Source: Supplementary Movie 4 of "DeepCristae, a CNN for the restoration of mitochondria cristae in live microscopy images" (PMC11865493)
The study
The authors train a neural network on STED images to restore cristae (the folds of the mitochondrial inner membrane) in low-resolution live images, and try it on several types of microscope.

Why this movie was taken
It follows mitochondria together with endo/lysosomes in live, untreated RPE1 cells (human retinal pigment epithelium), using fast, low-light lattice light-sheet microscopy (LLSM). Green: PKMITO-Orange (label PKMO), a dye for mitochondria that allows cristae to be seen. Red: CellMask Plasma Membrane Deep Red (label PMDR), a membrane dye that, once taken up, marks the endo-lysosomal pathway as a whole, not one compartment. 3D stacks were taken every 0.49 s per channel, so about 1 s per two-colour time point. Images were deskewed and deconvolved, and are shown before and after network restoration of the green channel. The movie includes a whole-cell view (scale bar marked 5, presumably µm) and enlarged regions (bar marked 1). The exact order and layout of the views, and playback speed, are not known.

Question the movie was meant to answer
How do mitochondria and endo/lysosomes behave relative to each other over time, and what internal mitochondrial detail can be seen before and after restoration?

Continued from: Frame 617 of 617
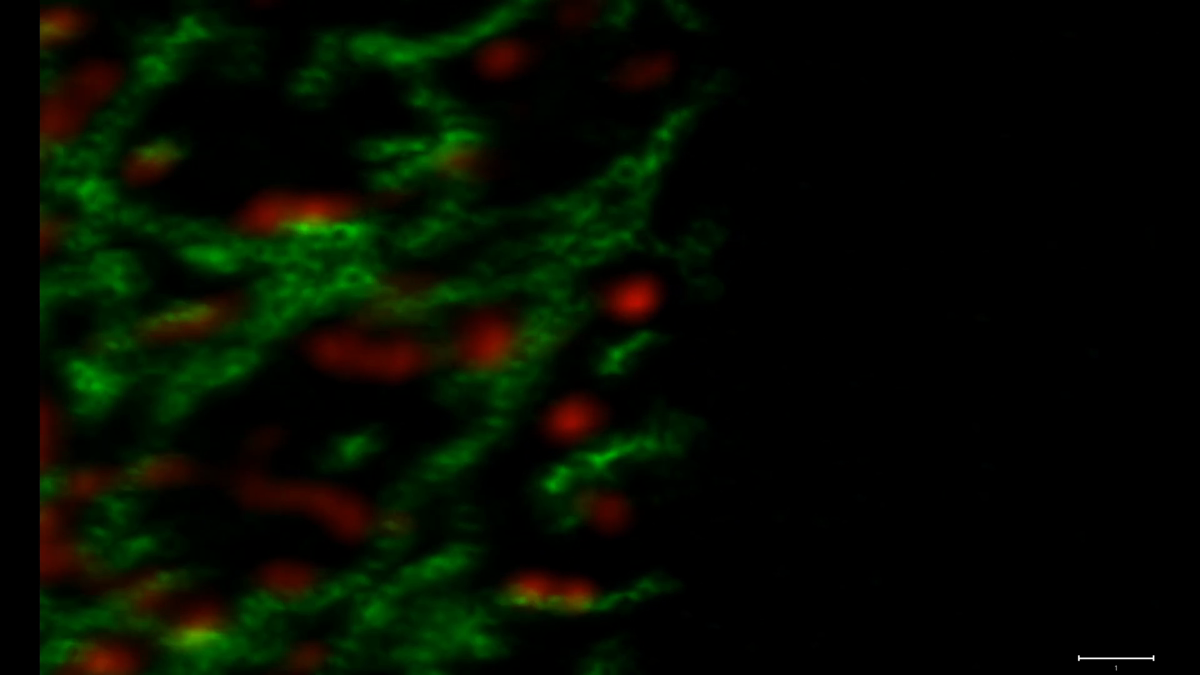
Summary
This RPE1 cell keeps a tubular mitochondrial network, which makes ATP on its cristae, interlaced with endo/lysosomes that sort and degrade cargo. Times are frame numbers, because playback speed is unknown and changes between views. The whole cell shows long mitochondria around the nucleus (frame 1); one time point is held until motion begins at frame 131.

In the first region, PMDR puncta regroup quickly while most mitochondria bend, extend or retract locally. An apparent break at 159–167 lasts one time point and is gone by 169, so it was probably not fission. A mitochondrion folds into a hairpin, then probably fuses with a branch (229–307) and stays joined while the fork slides about 2 µm (349).

The second region is the fan above the nucleus. Its first frames (353–369) return in opposite order from 371, so they are probably played backward and the PMDR cluster's dash and return is a playback effect. From 371, a thin strand carrying a PMDR body probably divides (371–415), and its ends separate by about 2 µm (493).

The third region, at the network's outer edge, restarts at the opening time point. One labelled static endosome stays near a forked mitochondrial tip (497–617), while a neighbouring mitochondrion extends past a PMDR cluster and meets the fork. Motors and tethers probably explain this mix of mobility and stillness.

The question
The movie answers this partly. Its clearest result is that endo/lysosomes usually move and regroup faster than mitochondria, meeting their sides, tips and junctions intermittently. PMDR bodies lie at the probable fusion (229–307) and fission (371–415) sites, and those at the fission site then disperse (493), whereas one stays near a tip (497–617). These meetings suggest transient contacts, but the resolution, possible depth overlap and lack of a contact marker leave tethering or causation unproven.

PKMO shows ladder-like rungs in enlarged views (203, 307, 493), about 0.3 µm apart where measured (307). That is wider than the roughly 0.12 µm between grouped cristae in HeLa cells (PMC6712041), so the rungs fit groups of cristae, or a sampling or processing limit, better than single folds. No restoration label or abrupt change in PKMO texture marks a matched unrestored view, so the gain from restoration, and whether processing created any rungs, remain unanswered.

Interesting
First, endo/lysosomes are present at the probable fusion and fission sites, and around the fission site they then disperse (229–307, 371–493). They could mark or promote remodelling briefly, or meet it by chance. Confidence is low to moderate. Many events could be compared with randomised organelle positions, with Drp1, Mfn2 and Rab7 imaged and contacts perturbed through Rab7 or TBC1D15, which regulates contact untethering in neurons (PMC7985376).

Second, the divided strand's ends stay close before moving about 2 µm apart (415–493). Scission and separation may be distinct steps, with tension or motors driving the second. Confidence is moderate for separation and low for mechanism. Matrix photoactivation would time the loss of continuity; laser cutting and microtubule depolymerisation would test tension and motors.

Third, one endosome drifts only about 0.6 µm from its start over most of the third view, near a mitochondrial tip, while a nearby cluster disperses (497–617). Selective tethering could hold it, or it may simply lack engaged motors. Confidence is high that mobility differs, low on the cause. Rab5, Rab7 and LAMP1 markers with contact reporters, followed by tether or motor disruption, could distinguish these.

